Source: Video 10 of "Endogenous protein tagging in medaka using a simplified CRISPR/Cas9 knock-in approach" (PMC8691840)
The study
The authors use CRISPR/Cas9 to insert fluorescent protein sequences into genes of the medaka fish (Oryzias latipes), so that proteins are tagged at their own loci, and they give a first description of the resulting knock-in lines in living embryos.

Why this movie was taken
It is part of the first description of the mapre1b-mScarlet line. Mapre1b (EB1) binds microtubule plus-ends; here its C-terminus is fused to mScarlet. The film is a close-up of the developing spinal cord in a living stage 35 embryo, with no experimental treatment described. Embryos for live imaging were anaesthetised with tricaine and mounted in low-melting agarose; this line was imaged on a laser-scanning confocal. Single panel, greyscale: brighter means more mScarlet signal. The yellow arrowhead marks a place the authors point to in the spinal cord. The printed clock runs from 00:00 to 04:35 (caption: time in minutes; read as min:s, about 5 s per distinct frame). Scale bar 10 µm.

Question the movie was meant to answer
What does the tagged Mapre1b signal look like in the spinal cord of a living embryo, and does it change over a few minutes, and if so how and where?

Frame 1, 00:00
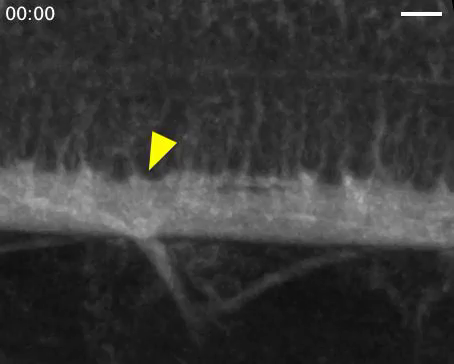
The spinal cord of this embryo has its microtubule-growth machinery labelled at natural levels, because the mScarlet sits on Mapre1b made from its own locus. Mapre1b (EB1) recognises the cap of a growing microtubule, gathers there, and falls off as the lattice behind it ages, so elsewhere it typically appears as short comets that vanish when growth stops. Neurons need such growth to extend and maintain axons and to build tracks for transport.

Here the strongest signal fills a continuous longitudinal band about 15 µm deep, most likely a tract packed with axons, where many microtubules and their growing ends overlap. Axons appear to converge at its lower edge and leave as a nerve that branches outside the cord, probably a ventral motor root. Above the tract, weakly labelled thin processes run between dark, rounded spaces, probably neuronal or glial cell bodies whose nuclei exclude much of the protein. The arrowhead points to one such pocket at the tract border.

The tissue looks intact and already wired. The band is mottled, but one frame cannot separate plus-end comets from free Mapre1b or dense neurites. The film tests whether this signal turns over within minutes, and whether it does so in axons, somata or the nerve.

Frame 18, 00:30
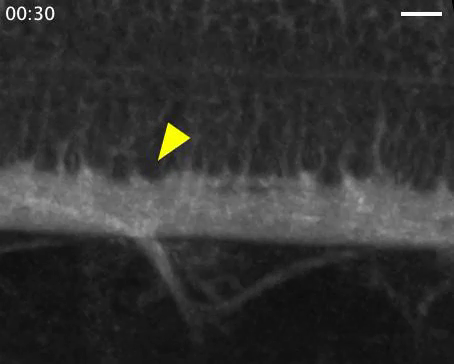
The cord's axons and cell bodies hold their arrangement over these 30 s, and so does the fine texture inside them, so any fast dynamics must lie in microtubule ends too faint or too crowded to stand out. The tract, the nerve exit and the branched nerve keep their shape. The tract's fine mottling is mostly fixed: the same bright and dark points recur from sample to sample, as expected of packed axons with a steady Mapre1b content. The flicker on top of it is no stronger, for its brightness, than in the cell-body layer, so imaging noise is enough to explain it and turnover of Mapre1b at plus-ends is not shown.

The authors' arrowhead wanders about 3 µm from the tract border into the cell-body layer, mostly in the last 15 s, while the tissue around it stays still. Its path wavers and no comet is visible at its tip, so it gives no speed or direction for a microtubule; it probably marks a place of interest by hand. For comparison, EB3 comets in zebrafish spinal sensory axons advance at about 0.08-0.11 µm/s (PMC5397401), so one growing end would cover about 2-3 µm in this interval.

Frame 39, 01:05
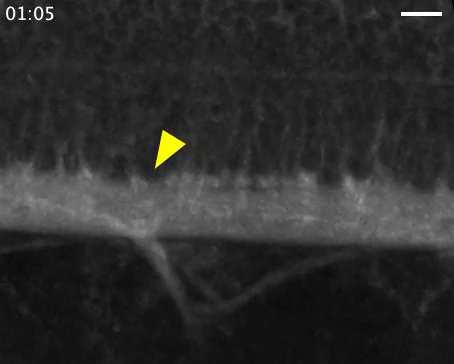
The cord's axons and cell bodies stay in place for another 35 s, so a nerve-cord architecture that is stable on this timescale still frames any microtubule turnover. The tract, the nerve exit and its branches keep their positions, and the tract's fine texture also stays the same apart from flicker. No bright point advances along the axons as a growing end carrying Mapre1b would, although many short-lived plus-ends could overlap there and hide one another. The signal falls by about 9% in the tract, and falls in the other tissues too. That points to bleaching of mScarlet rather than to loss of Mapre1b from microtubules in any one place.

The arrowhead drifts back toward the tract border, about 2 µm net, with a brief reversal near 00:45. A growing end advances one way, and a shrinking end normally loses EB1, so a single comet would not retrace its path. With no comet resolved at the tip, the pointer says where the authors were looking rather than how a microtubule moved.

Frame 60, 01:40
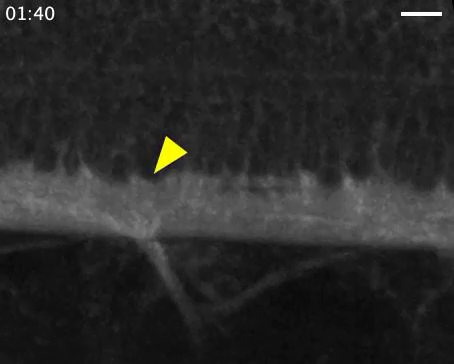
The cord's axons keep a steady stock of Mapre1b over these 35 s: the tract holds its outline and texture apart from about 9% dimming, with no wave, local build-up or loss. Overall balance is compatible with rapid turnover. In HeLa cells, EB1 on a microtubule end exchanges with a half-time of about 0.24 s, and one stretch of microtubule stays decorated for only about 2.7 s (PMC4791250). At the 0.08-0.11 µm/s measured for EB3 comets in zebrafish spinal sensory axons (PMC5397401), an end would move only about 0.5 µm between samples, so sampling alone should not prevent following a comet. Crowding, free Mapre1b and weak contrast are the likelier obstacles. The bright points among the axons converging on the nerve exit flicker in brightness but stay in place, so they are probably fixed parts of the axons rather than growing ends.

Those axons still reach the exit as a long oblique bundle from one side and a short one from the other, as expected of a motor root.

The arrowhead wavers within about 2 µm beside the same tract-border pocket, with a net shift of little over 1 µm, whereas a microtubule growing throughout would have advanced about 3-4 µm. The pointer more likely marks a region, with loose placement.

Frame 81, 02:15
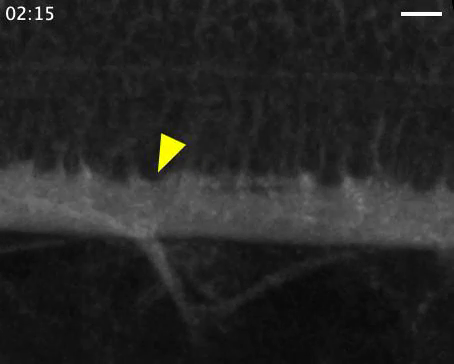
The cord's axons keep their Mapre1b supply and their routes through these 35 s, so the system still looks like stable wiring with any turnover confined to microtubule ends inside it. In the tract beyond the nerve exit, short bright streaks lie parallel to the axons. The clearest, about 3 µm long, stays within half a micrometre of one place, so it is probably a brighter axon or a small fascicle rather than a growing end, which would have moved on by 3-4 µm.

The short axon bundle joining the exit is harder to see in some samples than in others, and so are a faint process beside the outgoing nerve and the upright processes in the cell-body layer. These changes reverse within a sample or two and all the structures keep their places, so they are better explained by noise in a dimming image than by axons rewiring or by a lasting change of focus.

The pocket by the arrowhead persists, probably a cell body whose nucleus holds little Mapre1b, which fits the pointer marking a region.

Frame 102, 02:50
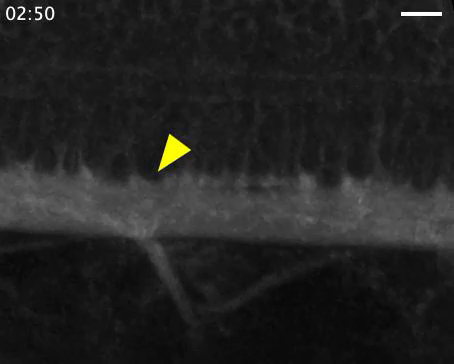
The cord's axons remain stably wired over these 35 s, with no sign of remodelling. The short bundle joining the nerve exit is distinct in some samples, including 02:50, and blurred in others; the faint process beside the outgoing nerve is likewise weak in the later samples. Axons would not plausibly withdraw and regrow within 5-10 s. The texture around the exit otherwise stays the same, so the flicker probably reflects noise on weakly labelled structures.

Near the arrowhead, a rounded cell body at the tract border keeps its place and its dark interior, consistent with a nucleus holding little Mapre1b and a thin surrounding rim of cytoplasm. The rim is sharper in some samples than in others, without a lasting change.

Within the tract, the fine texture is again fixed, and the changing specks on top of it form no track along the axons. Plus-end turnover remains plausible in living axons but is not shown. The pointer shifts up to about 3 µm along the border and returns, unlike one steadily growing microtubule.

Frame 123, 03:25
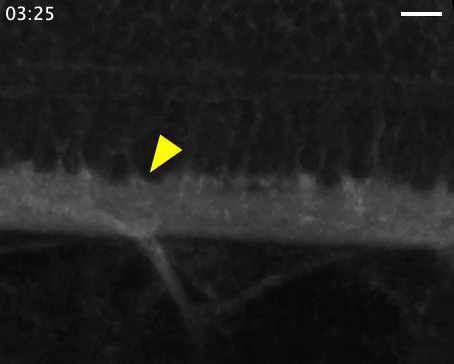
The motor axons keep their route out of the cord. Over these 35 s the long bundle runs across the tract as a nearly continuous cord and curves into the nerve, with a steady contrast of roughly 13% over the surrounding tract. Neither its course nor its share of Mapre1b changes, so there is no sign of new growth or recruitment. The continuity strengthens the motor-root reading. In axons generally, microtubule plus-ends point away from the cell body; in zebrafish spinal sensory axons about 95% of EB3 comets run outward (PMC5397401). Comets in motor axons should therefore run toward and down this nerve.

I see no such directional movement. Specks at the exit and along the nerve vary in brightness but stay in place, although the nerve is less crowded than the tract. Unbound Mapre1b and overlapping axons probably supply much of its diffuse signal and mask individual ends.

The rounded cell body at the tract border stays in place, its outline varying from sample to sample. The pointer drifts about 2 µm along that border, still with no resolved comet at its tip.

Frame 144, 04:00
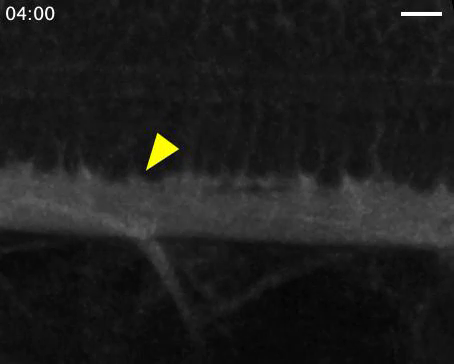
The cord's motor axons hold their route and their Mapre1b supply for another 35 s: the long bundle still runs through the tract into the nerve, and no front of signal moves along it. Brighter patches in the first stretch of nerve vary between samples, but they do not advance outward. They therefore give no evidence of the outward microtubule growth expected in motor axons.

The faint process beside the outgoing nerve keeps its place and flickers in brightness. The rounded cell body at the tract border loses some of its outline, though its dark interior remains. With signal now little more than half its starting level, a thin rim of cytoplasm is harder to see, so this need not mean that the cell changes shape or Mapre1b content.

Beyond the exit, the clearest tract streak is still about 3 µm long and still in the same place. EB1 comets are usually about 1 µm or less and move, so this is more likely an axon or fascicle than a growing end. The pointer moves only about 1 µm, with no resolved comet at its tip.

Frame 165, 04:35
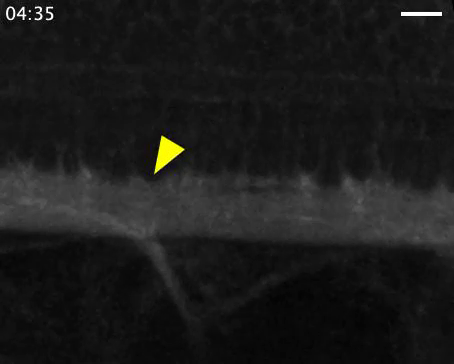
The cord's neurons finish the film with the axon routes and Mapre1b distribution they began with: most signal in the tract, a clear share in the motor nerve, little in the cell-body layer. The signal itself has fallen steadily since 00:00, by about half in the tract, 40% in the nerve and 60% in the cell-body layer. A smooth decline in every tissue is what bleaching of mScarlet would give; nothing suggests that one group of cells loses Mapre1b.

Along the tract border, a row of small spots is slightly clearer around 04:15 to 04:25 than at 04:35. They stay in place, so they are probably the bases of the thin upright processes entering the tract rather than advancing comets. The long motor bundle still curves into the nerve, and its patchiness shows no outward progress.

The pointer ends about 2 µm along the border, beside the same dark pocket. EB1 turnover at growing ends is expected in living axons, but the changing specks here need no more than imaging noise. At this contrast and roughly 5 s sampling the movie shows me no individual microtubule growing, nor its direction.

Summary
Mapre1b normally collects on growing microtubule ends and falls off as the lattice behind them ages, helping neurons to renew the tracks that support axons and transport. Here the tagged protein is strongest in a longitudinal tract about 15 µm deep, clear in a probable motor nerve leaving it, and weak among the cell bodies, whose dark interiors are probably nuclei. A companion stack of this line shows such nerves leaving the ventral tract segment after segment, which supports the motor-root reading.

From 00:00 to 04:35 the axons and nerve keep their routes, and the tract keeps the highest share of signal. Even the tract's fine texture is mostly fixed: its bright points recur in the same places from start to end. The specks that change between samples are no stronger, for their brightness, than those in the cell-body layer, and form no followable track. Faint structures, such as the short bundle at the nerve exit and a process beside the nerve, flicker from sample to sample but stay in place, so noise explains them better than remodelling. The signal halves in the tract and falls in every tissue, as bleaching would produce.

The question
The movie answers partly. It clearly shows where tagged Mapre1b is: concentrated in the axon tract, present in the branching nerve and sparse in the cell-body layer, already at 00:00 and still at 04:35. Over minutes this pattern is stable apart from widespread dimming. I could not resolve a comet, direction or speed, including at the arrowhead, which wavers around one tract-border pocket. EB3 comets in zebrafish spinal sensory axons advance about 0.08-0.11 µm/s (PMC5397401), or about 0.5 µm per sample here, so several comets standing some 10-15% above the local signal in the motor bundle or nerve should have been noticeable. Fainter, fewer or more crowded ends would be missed. The authors may see dynamics there that I cannot confirm.

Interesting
1. The tract border carries persistent bright tufts where upright processes enter, visible from 00:00 to 04:35. They could be microtubule-rich bases of axons, dendrites or radial glia. I am confident of their persistence, unsure of identity. Sparse neuronal and glial membrane labels would distinguish these.

2. Two faint longitudinal lines, about 6-7 µm apart, cross the cell-body layer throughout, and many upright processes from the tract reach up to the lower one. They could be the walls of the central canal, where apical microtubules or cilia gather Mapre1b, or simply thin axons. I see no dark slit between them, unlike the probable canal in deeper planes of the companion stack, so the canal is a tentative guess; staining for ZO-1 and acetylated tubulin, with a z-stack, would test it.

3. The tract outshines the cell-body layer throughout. Axons may hold more growing ends there, or just more cytoplasm in a packed volume. The contrast is certain, its cause is not. A co-expressed cytoplasmic fluorophore would correct for volume; imaging single axons at 1 s or faster, with and without low-dose nocodazole, would count comets.

